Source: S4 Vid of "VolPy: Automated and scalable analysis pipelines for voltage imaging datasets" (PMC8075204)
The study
The authors present software that corrects motion, finds neurons and extracts spikes and subthreshold signals from fluorescence movies of voltage indicators, and compare it with other analysis programs on simulated and real recordings.

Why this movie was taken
It shows an example neuron as its voltage changes. It is cited where the programs are compared on previously published recordings with simultaneous electrophysiology, from larval zebrafish tegmental area and mouse cortex layer 1. Which recording this is, and whether it is one of these, is not stated. Those species' datasets used Voltron, a mostly membrane-located indicator that is brighter at lower voltage; whether the sign was inverted or the baseline removed here is not stated. Single greyscale panel, 128 by 80 pixels, 750 frames. No clock or scale bar is visible in the frames supplied. Dataset imaging rates were 300 Hz (zebrafish) and 400 Hz (mouse layer 1), but this movie's frame interval is not given. No labels identify structures.

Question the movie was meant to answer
When the neuron's voltage changes, how is the brightness change distributed across the image, and how does this compare from one event to another?

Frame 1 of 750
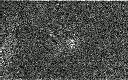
The system is a single neuron in brain tissue, whose plasma membrane holds a voltage set by ion pumps and leak channels. Synaptic currents nudge that voltage by a few millivolts; if it reaches threshold, sodium channels open and potassium channels then repolarise the cell, giving a spike of a millisecond or a few. If the indicator here is Voltron, as in the related datasets, a voltage-sensing rhodopsin in the membrane quenches an attached dye by energy transfer, more strongly as the cell depolarises, so raw fluorescence falls during a spike. The movie probes how such a change spreads over the soma and any processes in focus, and whether each event uses the same membrane.

At this moment the neuron shows no clear cell-wide response. A small patch near the middle is modestly brighter than its surroundings, with a weaker spot nearby and a diffuse brighter area at the tissue's left margin, but no soma outline or dendrite emerges from the photon noise. Steady membrane fluorescence would normally outline a labelled cell, so the baseline has probably been subtracted. The patch could be part of this neuron, a neighbour's activity or residual tissue movement. One frame, with its sign unknown, cannot separate rest from a small depolarisation or hyperpolarisation.

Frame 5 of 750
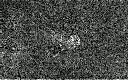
The neuron's soma comes into clearer view: the small central patch has become a rounded area with a fairly crisp far edge, the size and shape expected of a cell body. This favours the earlier patch being part of this neuron. Its total signal has risen only about a tenth, mostly before this image, so a voltage change is possible but weakly supported. A soma is electrically compact, so a real voltage change should alter nearly all its membrane together.

A thin, broken line now runs obliquely from near the soma, with fainter haze beside it. These may be a dendrite or axon of this cell. The diffuse area at the tissue margin has weakened by about a quarter over the same images. Sharper edges on one structure with loss of signal from another would also follow if the tissue moved slightly through the focal plane, so focus competes with voltage as the cause.

With sign and frame interval unknown, even a true voltage change here could be a spike, a subthreshold depolarisation or a hyperpolarisation.

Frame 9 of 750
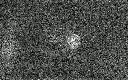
The neuron's soma now gives its first clear brief event: it dims slightly, then rises by about a third of its displayed signal within a single image and fills a nearly complete round profile with a faint rim along part of its edge. That fits a membrane indicator changing over a whole compact cell body at once, and is far stronger than the modest brightening a few images ago. The unknown sign still leaves depolarisation, possibly a spike, versus hyperpolarisation open.

The oblique line is at its strongest, though broken into spots, while the soma is dim, and is weak when the soma is brightest. A process close to the soma should share most of a slow voltage change, so the line's visibility here is probably set more by focus or slight tissue movement than by this cell's voltage; that does not exclude its being a neurite.

The diffuse area at the tissue margin brightens in the same image as the soma, though it had weakened while the soma came into view. An out-of-focus neighbour, or tissue moving through the focal plane, could explain that without a shared signal.

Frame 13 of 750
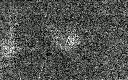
The neuron's brief event is over: within one image the soma returns to about the level it had before the event, then regains part of its signal and is patchy. A fall this abrupt favours a short voltage change over a sustained shift. The soma still stands out from the surrounding tissue, but it does so at its ordinary level too, so standing out is not evidence that the cell remains depolarised. A baseline set low, or leftover resting fluorescence, would keep a bright cell visible. The unknown frame interval prevents calling this a single spike.

The diffuse area at the tissue margin strengthens as the soma weakens, so their one coincidence does not hold up. A thin streak at the tissue edge, well away from the soma, begins to show along with the margin area, while the line beside the soma is faint. Different structures appearing in turn suggests that the tissue is moving through the focal plane.

A faint haze extends from one side of the soma; it could be an out-of-focus process or a neighbouring cell.

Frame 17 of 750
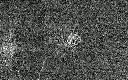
The neuron's soma is close to its ordinary brightness, yet its outline is now clearer: a nearly closed, bright rim around a mottled, partly darker interior. That fits an indicator concentrated in the plasma membrane, with nucleus and cytoplasm contributing little. Because the total signal has hardly changed, the rim tells where the indicator sits rather than showing a new voltage event; a small focus change could sharpen it without any change in membrane potential.

The haze beside the soma mostly fades, leaving a short, weak extension that could be the base of a process. The straight line that left the soma earlier is faint. The streaks that were clearer just before, and now fade, lie well away near the tissue edge and are different structures, probably neurites of another cell or another depth. They appear with the diffuse margin area, which has been strong over the same images and is now easing. These parts changing together, while the line at the soma is weak, again fits tissue moving through focus better than one neuron's voltage.

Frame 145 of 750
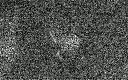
The neuron is between events: its soma has stayed within a narrow brightness range over the last images and is now a patchy, diffuse fill. The main events came earlier in this stretch. Around frames 59-63 the whole soma rose over about three images, to nearly twice its usual displayed signal above the tissue, then fell back in one image. Briefer rises came at frames 29 and 121. A compact cell charging its whole membrane, by a spike, a burst or a larger depolarisation if the display is inverted, would look like this.

A second pattern is rhythmic. About every eight distinct images, as at frames 21-23, the straight process, the second branch and the haze beside the soma sharpen together while the margin area and the distal streaks fade; then the pattern reverses. The soma's total does not follow it. Tissue pulsing through the focal plane, perhaps with the heartbeat, explains this better than voltage. Shortly before this moment the straight process sharpened without any rise in the soma, and two separate streaks now lie beside the cell, one along the second branch. Shifting image borders show that position was also being corrected.

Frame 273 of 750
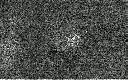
The neuron's processes have just come into sharp view and faded again, probably without a strong voltage change. For two successive distinct images the soma's membrane showed a sharp rim, strongest on the side away from the tissue margin, with a straight process joined to it, a second branch and haze; now the rim is a patchy fill and the process is lost in noise. Yet the soma's total signal was slightly below its usual level at that moment. A spike should raise or lower the whole soma, not only sharpen its edge. The margin area dimmed in the same images and has since returned, as in the earlier cycles of about eight images, so tissue movement through focus is the likelier cause. The process still looks like a real neurite continuous with the soma.

The soma's own brief rises in this stretch were modest, near frames 183 and 241, and did not need the processes to sharpen.

Around frames 183-189 a dark patch entered between soma and margin and travelled about one soma diameter per distinct image, along a track parallel to the second branch. Something is flowing there, probably blood in a small vessel.

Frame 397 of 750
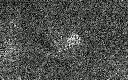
The neuron's soma is now brightening as a whole, after a process display that probably was not electrical. Around frame 385 the straight process and a second branch with haze stood out together, but the soma's total had by then dropped to slightly below its usual level, and the margin area was weak. This is the same eight-image alternation as before, so the sharpened branches mark a moment of focus. Return to the same lines supports real, fixed structures; the straight one is probably continuous with the soma.

In the present image the soma's full profile has gained about a quarter over its usual displayed signal, without a matching swing in the margin area, and a beaded stretch of the straight process is visible. This is a better candidate for membrane voltage, with the process perhaps sharing it. A stronger soma rise came at frame 365, filling the round profile while the straight process was not prominent.

Around frames 299-303 the track between soma and margin brightened; at 307-313 a dark band then swept along it from the far end toward the second branch's outer end, about one soma diameter per distinct image. A second passage along one track favours flow in a vessel.

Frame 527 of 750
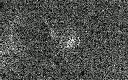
The neuron's soma is back near its usual level after a clear rise and fall. Over three images, frames 507-511, its full round profile was bright with little of the processes; within one image it fell below average, stayed low for two images, and has since recovered patchily. It never lost its signal completely, so some resting or baseline residue probably keeps it visible. The fall is proportionally much larger than the margin area's, so a change in membrane potential is a good candidate, although a small border shift at that moment may contribute. In the recovery the haze and branch bases returned briefly with the next focus cycle, and now a faint spot lies along the second branch.

Other soma rises came at frame 399, completing the one that was beginning, and around 479-483. In the latter the straight process was also visible, but at the phase when it usually sharpens, so sharing of voltage cannot be separated from focus there.

At frames 419-425 a dark band again travelled between soma and margin, from the same end in the same direction, after a brief brightening of its track. Repeated one-way passage strengthens the reading of flowing blood or plasma.

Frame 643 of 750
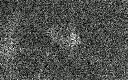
The neuron has had one real soma event and one display of its processes, and the two did not coincide. At frames 623-625 the whole soma brightened for two images while the margin area was strong and the straight process weak. Its total then fell back to average. A few images later, at 629-633, the rim, straight process, haze and second branch stood out sharply, yet the soma's total was average and then slightly low. Voltage spreading from the soma should not leave the soma unchanged, so the branches were probably revealed by the recurring focus change.

The rest of the sequence fits the same cycle. As the image border shifted and the branches vanished in one step, a round soma profile remained, the margin area strengthened, and a thin streak appeared far from the soma; that streak has accompanied a strong margin area throughout. Different labelled membrane was exposed in turn. The branches do recur on the same lines, so they are fixed structures of this neuron or its neighbours.

The soma has since varied around its usual level, once showing its rim, and now returns patchily with faint haze while the margin weakens.

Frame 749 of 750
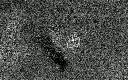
The neuron's soma is close to its usual level and unaffected as a dark band passes beside it. The last sharpening of both branches, near frames 731-733, again came without a rise in the soma, then gave way to a round profile with almost no process.

The dark band first appears at its far end in the preceding image and has now lengthened obliquely between soma and tissue margin. It follows the same track and direction as the bands near frames 185, 307 and 419, advancing one to two soma diameters per distinct image. A hyperpolarised neurite should change almost at once along its length and be much thinner than this, which is nearly a soma wide. Blood cells or plasma moving in a vessel are therefore likely. Inversion matters: dark would mean absorption in a raw display, extra fluorescence in an inverted one.

The bright, kinked spot in the images before it lies on the outer part of the straight process, where that process meets this track. Tracks brightened before two earlier bands too, so the spot may belong to the passage rather than to local dendritic voltage. The straight process runs nearly at right angles to the band, which favours a neurite; the second branch runs parallel along the band's soma side and could mark a vessel edge. The soma recurs most reliably.

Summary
A neuron's ion channels and synaptic currents move its membrane voltage, and a membrane-located indicator turns that movement into a brightness change. Current spreads almost at once through a compact soma, so most of its membrane should respond together, while nearby neurites share changes to differing degrees.

Three processes overlap here. First, the whole soma brightens briefly, mostly for one image and sometimes two or three: clearest at frames 59-63, also at 9, 29, 365, 399, 481 and 623-625. It fluctuates about twice as much as photon noise predicts, so these are the best candidates for spikes, bursts or depolarisations if the display is inverted. Second, about every 8.3 distinct images the straight process, second branch and haze sharpen while the margin area and distal streaks fade. The soma's total does not rise with them (frames 21-23, 269-271, 385, 629-633), so this is probably tissue moving through focus. Third, a dark band crosses between soma and margin at least four times (near frames 185, 307, 419 and 749), always the same way, probably blood flow.

Frame interval and sign are unknown, so durations and polarity cannot be given.

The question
Partly. With the rhythm removed, the brightness change in the soma's own events fills the whole round profile fairly evenly and drops to little beyond its edge; it is not concentrated at the rim. The average event adds over a third of the soma's displayed signal above the tissue and is gone by the next image. This pattern repeats from event to event, with size and duration varying most. The straight process and haze join weakly at best, and the second branch shows no detectable share.

Sharp rims and prominent branches, by contrast, recur with the focus rhythm while the soma's total is average or slightly low, so neurite visibility cannot be read as voltage size. Without a voltage trace, the movie cannot assign soma events to spikes, subthreshold shifts or hyperpolarisations.

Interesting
The rhythm dominates the margin area and the processes, with the two in antiphase. In mouse cortex, tissue movement follows the heartbeat at 7-10 Hz (PMC3794294). If that is the source, each distinct image spans about 12-17 ms, longer than one camera frame in the related datasets, so single spikes would be averaged with neighbouring frames. Confidence is high for a shared rhythm, moderate for focus movement, low for heartbeat. A cardiac monitor and a voltage-insensitive second label would test it.

The dark band repeats along one track, moving one to two soma diameters per distinct image, nearly at right angles to the straight process and parallel to the second branch, which may mark a vessel edge. Confidence is high that it is not neuronal voltage, moderate for blood. A vessel dye would settle it.

The straight process brightens slightly with soma events, at the edge of detection. Spread of voltage into a proximal neurite is expected, but out-of-focus soma light and residual movement could also give this; confidence is low. Somatic recording with a cell fill would distinguish them.

